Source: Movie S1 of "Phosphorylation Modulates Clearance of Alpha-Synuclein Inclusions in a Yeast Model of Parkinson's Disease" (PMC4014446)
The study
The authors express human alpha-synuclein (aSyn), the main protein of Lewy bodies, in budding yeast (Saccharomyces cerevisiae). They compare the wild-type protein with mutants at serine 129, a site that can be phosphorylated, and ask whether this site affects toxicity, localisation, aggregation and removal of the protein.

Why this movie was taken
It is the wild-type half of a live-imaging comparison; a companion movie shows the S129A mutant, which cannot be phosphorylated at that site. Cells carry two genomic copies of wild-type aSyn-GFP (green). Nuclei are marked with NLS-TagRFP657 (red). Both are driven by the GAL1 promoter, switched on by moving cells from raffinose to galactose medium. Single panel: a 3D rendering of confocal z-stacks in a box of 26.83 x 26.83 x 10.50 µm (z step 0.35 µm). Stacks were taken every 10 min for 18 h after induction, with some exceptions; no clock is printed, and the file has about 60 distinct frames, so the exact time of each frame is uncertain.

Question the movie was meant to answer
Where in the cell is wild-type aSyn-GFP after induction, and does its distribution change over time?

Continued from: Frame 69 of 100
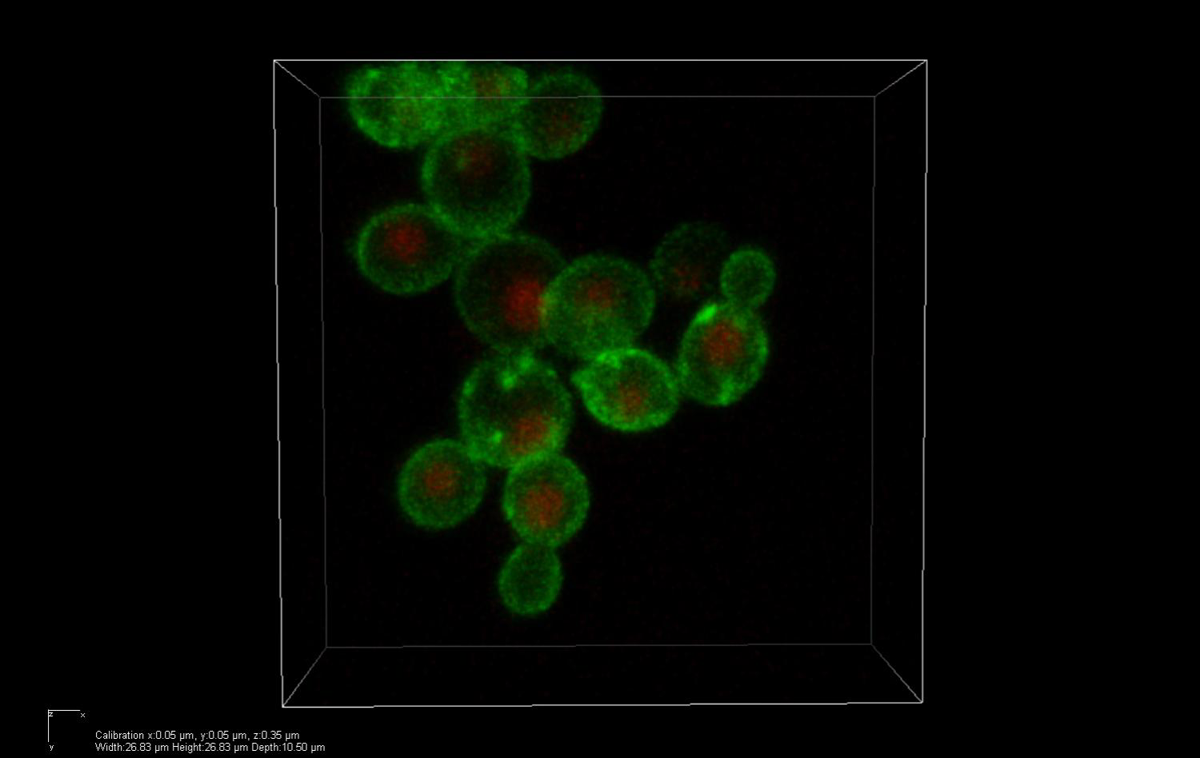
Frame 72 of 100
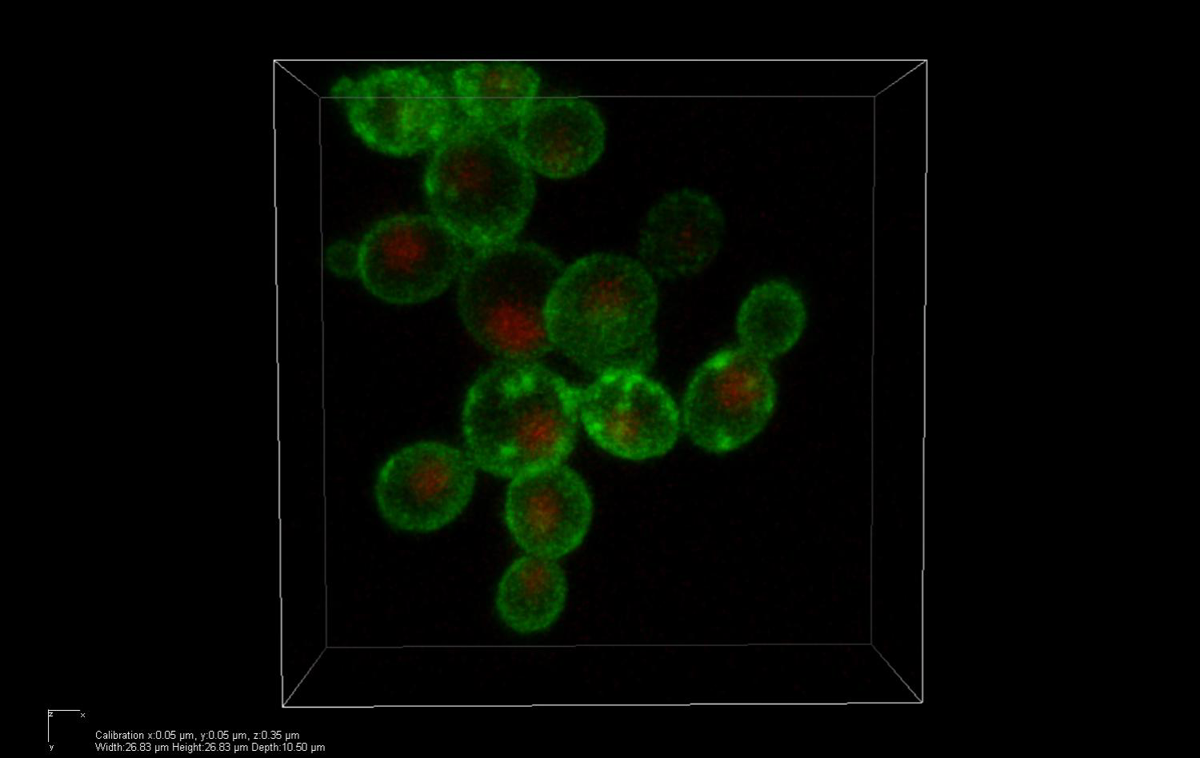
The cells keep segregating nuclei into buds that lack obvious aSyn foci. The lower daughter's bud gains an NLS patch near the neck late in the interval while the parent keeps its own. The far daughter's bud widens by almost a third and her nucleus moves toward its neck, but her edge foci remain behind.

Inside the bright mother, foci are being rearranged. Those near the cell edge first sharpen into two spots, then spread into a broader patch, while the inner focus beside the nucleus brightens and then loses definition. Such quick changes fit mobile vesicle clusters better than rigid aggregates, although movement in depth could contribute. The neighbouring budding cell develops internal patches between its edge and nucleus.

A rimmed bulge emerging beside the weak daughter supports the hidden-bud explanation for her brighter interior, though its parent is uncertain. On the weak mother's other side, the nucleated cell, probably an earlier daughter, grows a faintly rimmed bud, so low-expressing cells also keep dividing without clear foci.

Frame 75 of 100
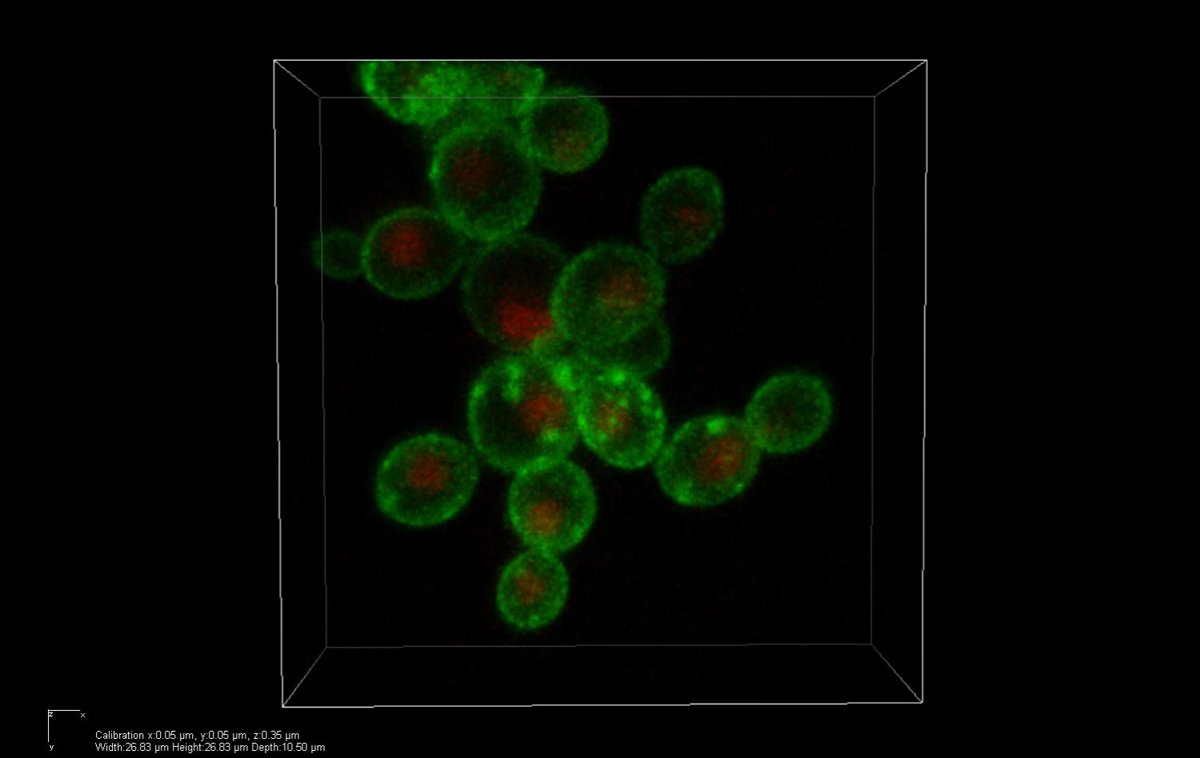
The far daughter is dividing her nucleus while her aSyn foci stay behind. Her bud widens by about a quarter, and a faint NLS patch appears just inside it near the neck by the end, while she keeps the stronger patch. Both edge foci remain on her side, though one sharpens and then spreads, so retention again accompanies nuclear transfer. In the lower daughter's bud, the NLS patch moves from the neck to the centre, as expected once a nucleus has been delivered.

The bright mother's edge foci draw into an elongated cluster reaching inward, and her neighbour resolves into several discrete foci. A strong spot at their contact could lie in the neighbour's small bud, which would be an exception to retention, but overlap prevents assignment.

The low-expressing cells keep growing without clear foci: the small bud widens by about half, and the bulge beside the weak daughter now shows its own rim. The weak mother's nucleus presses toward this crowded region, so she may be its parent.

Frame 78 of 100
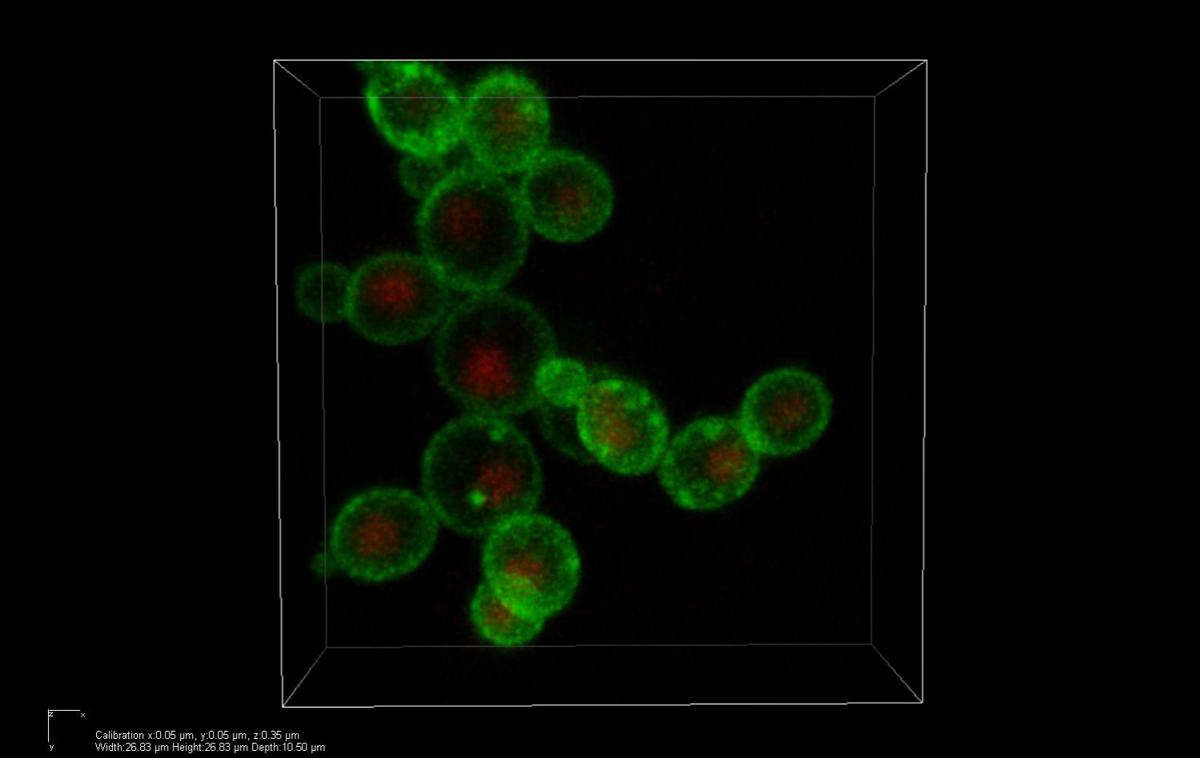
The aSyn-containing cells finish one division and begin the next, while their foci are remodelled. The far daughter's NLS patch, at first faint near the neck, strengthens and centres in her focus-free bud while she keeps her own, so her nucleus has divided. The bright mother's detached daughter, which received a nucleus but no clear focus, forms a small bump that becomes a bud.

The bright mother's elongated edge cluster breaks into separate spots, then mostly disappears, while her inner focus beside the nucleus becomes compact. Coalescence or partial clearance could explain this, though a shift of the colony may also have rotated her or removed overlap. The shift exposes her neighbour's small bud, rich in diffuse aSyn but lacking a compact focus, which weakens the suspected exception to retention.

The weak mother's nucleus recentres after another NLS patch appears near the adjoining bulge, supporting nuclear delivery into it, although overlap leaves parentage uncertain. The weak daughter and her bud leave the imaged volume, so their later fate cannot be followed.

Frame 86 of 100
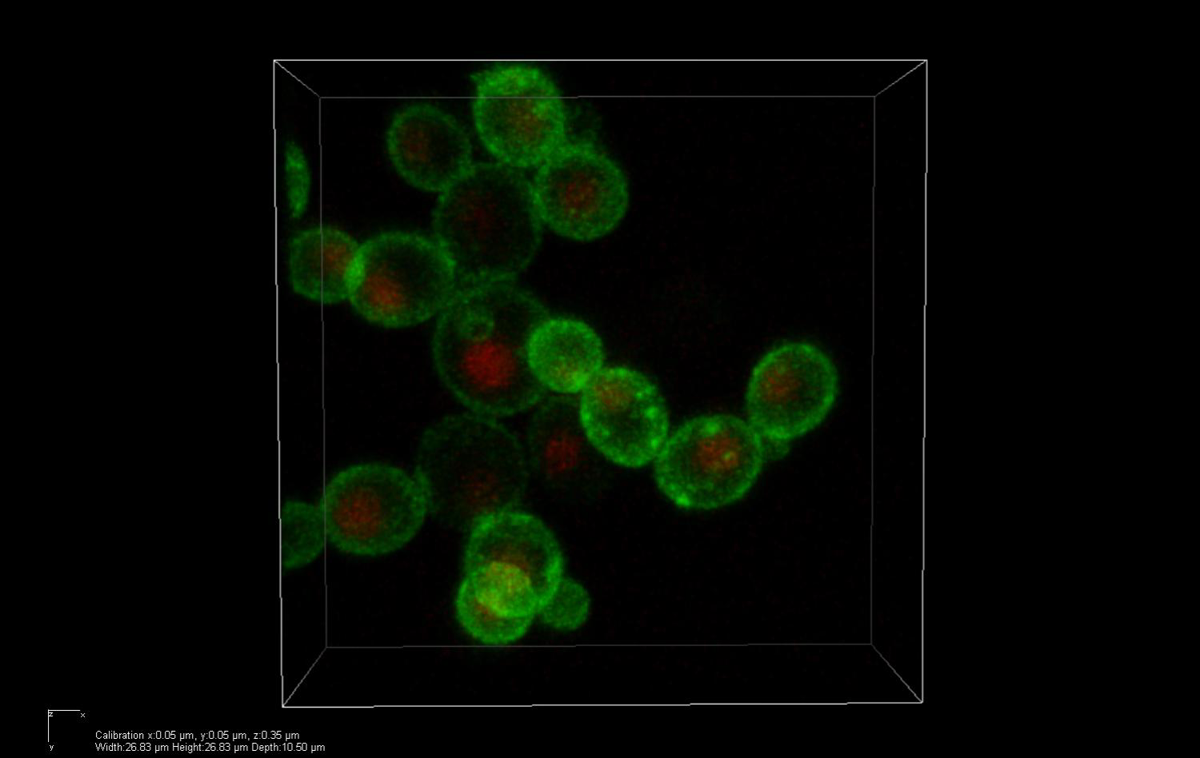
The cells keep passing nuclei to buds while conspicuous aSyn foci stay behind. The neighbour's aSyn-rich bud widens by at least half; her nucleus shifts toward the neck, and a faint NLS patch appears just inside the bud late on. She keeps several edge foci while the bud shows rim and diffuse protein, strengthening the case that it was not an exception to retention. The low-expressing cell on the weak mother's other side also gives its enlarged bud an NLS patch while keeping its own.

The bright mother's inner focus shrinks and vanishes. Early in the interval it loses nearly half its brightness while her rim loses only about a fifth, so dispersal may have begun. Her rim and NLS signal then dim as well, so she is also tilting or drifting in depth, and clearance cannot yet be separated from a focus that has left the imaged volume.

New buds arise beside the lower daughter's overlapping pair and beside the far daughter's pair, their parents uncertain. A small aSyn ring appears late over the weak mother: probably a bud seen end-on, though an aSyn-coated internal compartment is possible.

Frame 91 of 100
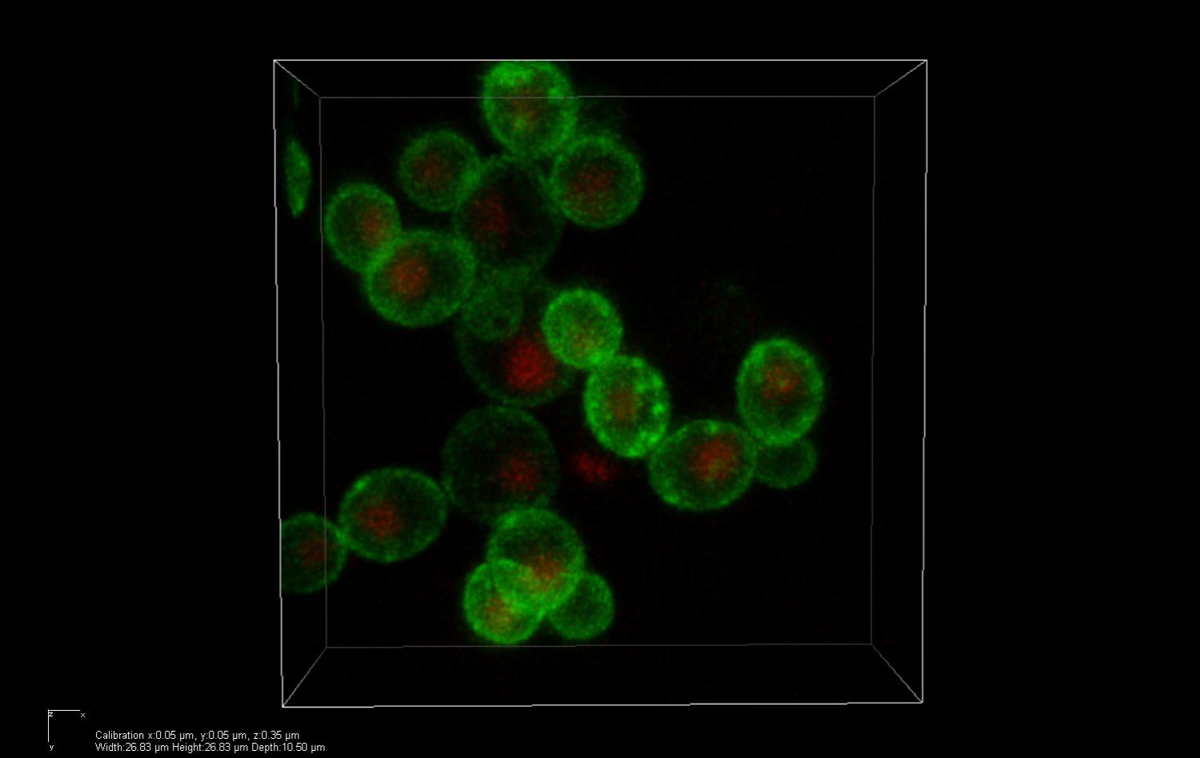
The weak mother region is adding another cell without forming conspicuous aSyn foci. The small aSyn ring over her roughly doubles in width and reaches beyond her edge, so it is a bud seen in projection, not an internal compartment; its small dark centre could be a vacuole. Its parent is still uncertain.

The neighbour has finished dividing her nucleus: the faint NLS patch in her aSyn-rich bud becomes clear, while her own returns to the cell centre. She keeps several edge foci and the bud still has no comparable ones, which extends the retention pattern. The far daughter's foci, including the one over her nucleus, fade as her rim persists, favouring dispersal or remodelling, though rotation could hide them. The bud beside her pair and that beside the lower pair both enlarge, with no NLS patch yet.

The bright mother, now one of two dim cells near the colony's centre, begins to return from depth. Her NLS signal strengthens and her rim can be traced again, but no focus reappears with it; her rim is still too dim to say that the foci are gone. The other dim cell, partly behind the neighbour, abruptly loses its rim but keeps NLS signal, which depth drift explains better than aSyn clearance.

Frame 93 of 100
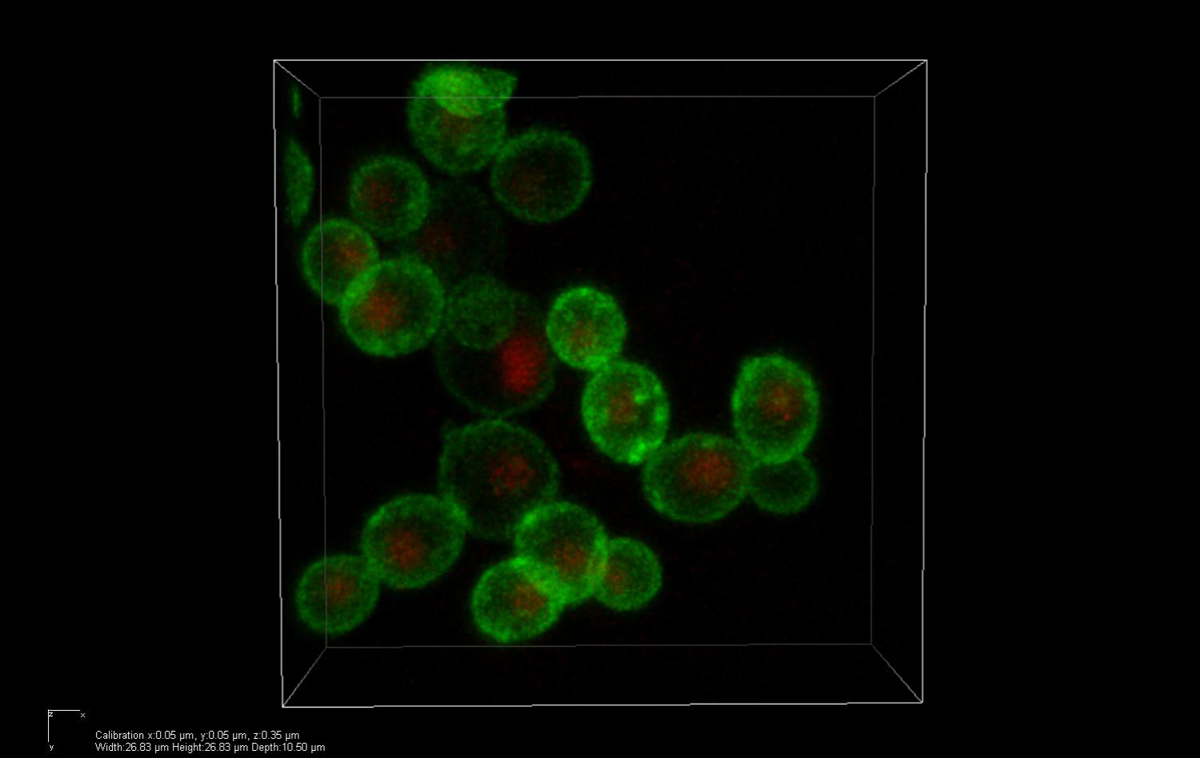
The bright mother is back in the imaged volume without her foci. Her rim and NLS signal are close to the levels last seen when her inner focus shone at more than twice her rim, yet now nothing inside is brighter than the rim. This favours real dispersal or clearance of that focus, although one left beyond the imaged depth is not ruled out. A tiny bump at her edge suggests she is budding again.

The lower pair has divided a nucleus into its new bud: an NLS patch now lies inside that bud, toward its neck, while both older cells keep theirs. As the pair rotates apart, the bud is seen to join the larger cell, the bright mother's lower daughter, making her the likely parent. The bud shows rim and diffuse aSyn without a distinct focus.

In the neighbour, several small edge foci give way to fewer, stronger ones: one near her nucleus and a cluster at the edge facing the next cell. This suggests coalescence, although rotation could also bring foci into line. Her nucleated bud still lacks a comparable focus.

The bud over the weak mother widens further, and her NLS patch elongates, perhaps before division, but not clearly toward that bud. The cell that had lost its rim now nearly loses its NLS signal too, supporting drift out of the volume over aSyn clearance.

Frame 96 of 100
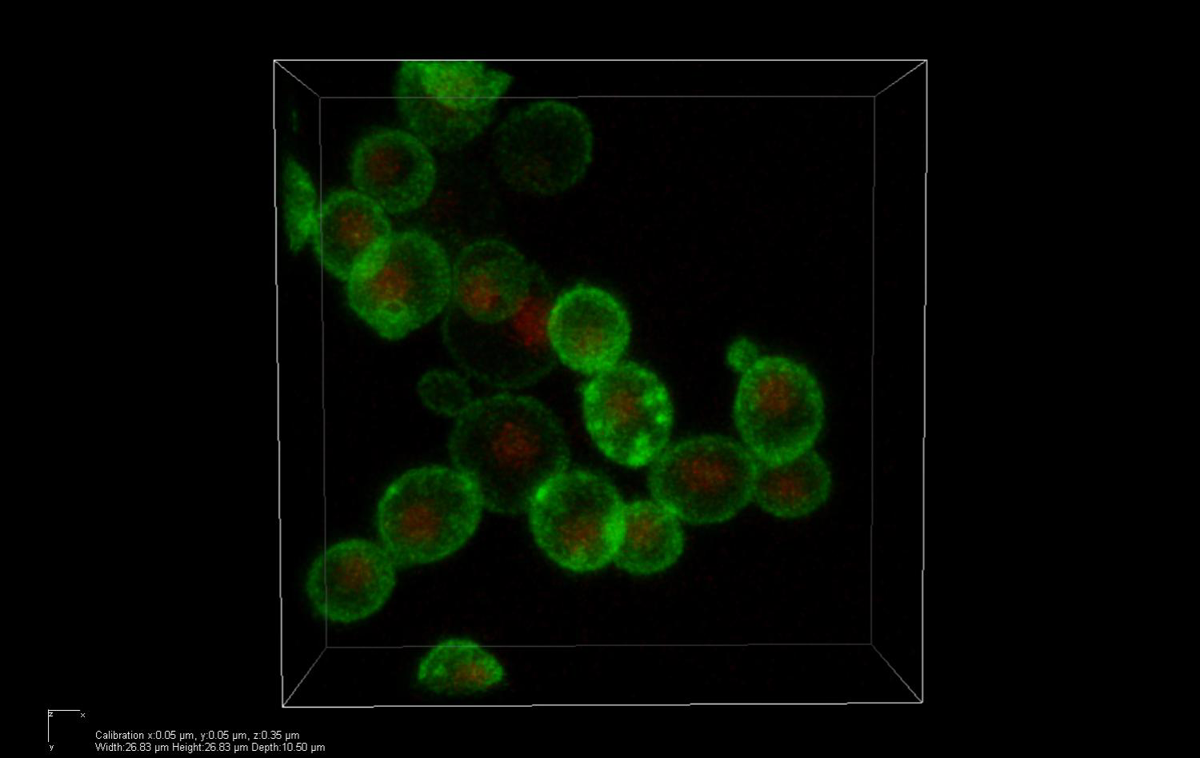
The weak mother has divided her nucleus into the bud over her. Her large NLS patch separates into a smaller one she keeps and another within the bud's aSyn rim, with the marker shared about equally, making her the likely parent. Neither shows a clear focus, again fitting the dose threshold.

The bud beside the far daughter's pair also gains an NLS patch. The far daughter's nucleus first shifted toward it and then recentred, while her own daughter started a separate bud, so the far daughter is probably the parent. The bright mother's bump becomes a rimmed bud without NLS signal, and she still shows no clear focus. A cell that carried prominent foci and then lost them has therefore started another cell cycle.

The neighbour again shows several separate edge foci, so the earlier coalescence was temporary or due to rotation; her nucleated bud still lacks comparable ones. The lower pair has separated abruptly: the lower daughter keeps the nucleated bud, which strengthens her parentage, while her older daughter is probably the spotty cell now cut by the edge of the volume. On the left, a small aSyn ring at one cell's bulging edge is probably another bud.

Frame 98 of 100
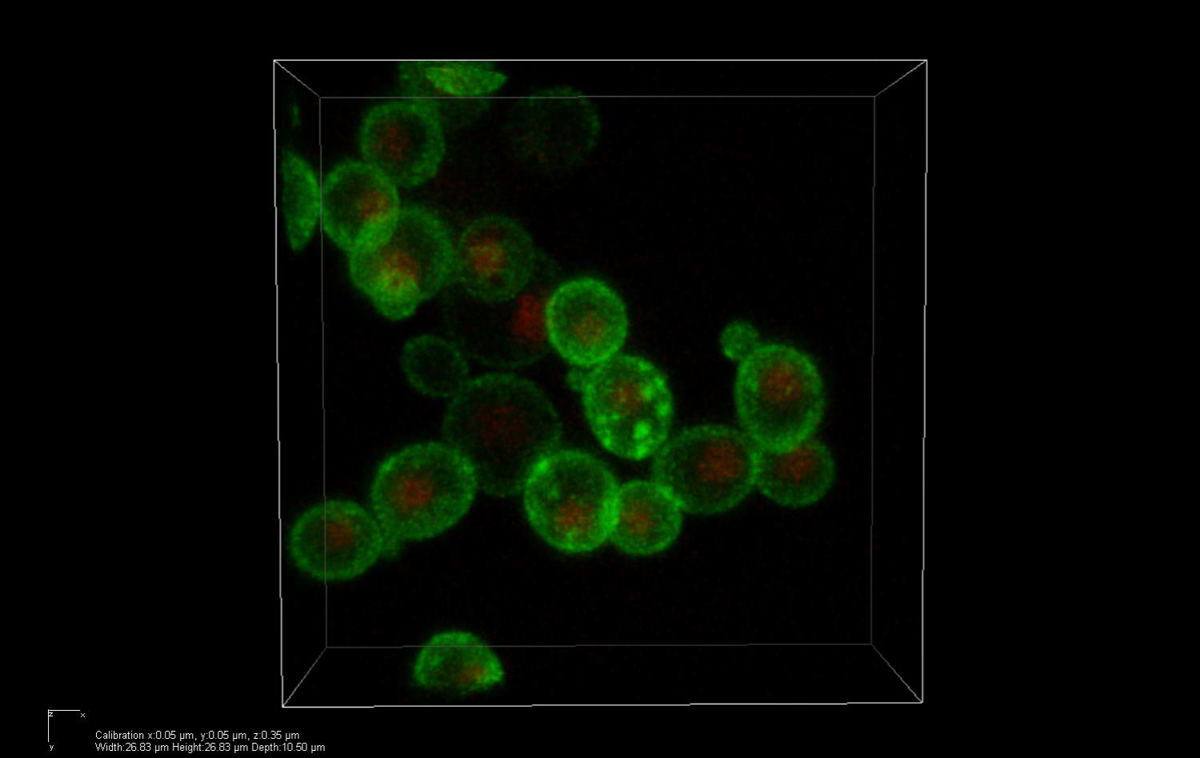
The colony keeps budding while aSyn foci stay confined to a few strongly expressing cells. The small ring at one left-hand cell's edge is now a rounded, aSyn-rimmed bud, and its parent's nucleus lies closer to it, as expected before nuclear division. The bright mother's bud widens by about a third, still without an NLS patch, and the bud on the far daughter's partner also enlarges. Small bumps appear between the neighbour and her daughter, and between the bright mother's detached daughter and that cell's own daughter. They are probably new buds, with uncertain parents.

The neighbour's foci become fewer and more compact, with a strong one well inside the cell and others at its edge. Her nucleated daughter remains rimmed without comparable foci. Similar regrouping has reversed before, so this fits mobile clusters better than permanent aggregate growth, though rotation could contribute.

The weak mother and upper dim cell lose rim brightness as the colony shifts, and the bright mother's NLS signal halves, so depth drift explains these losses better than aSyn clearance.

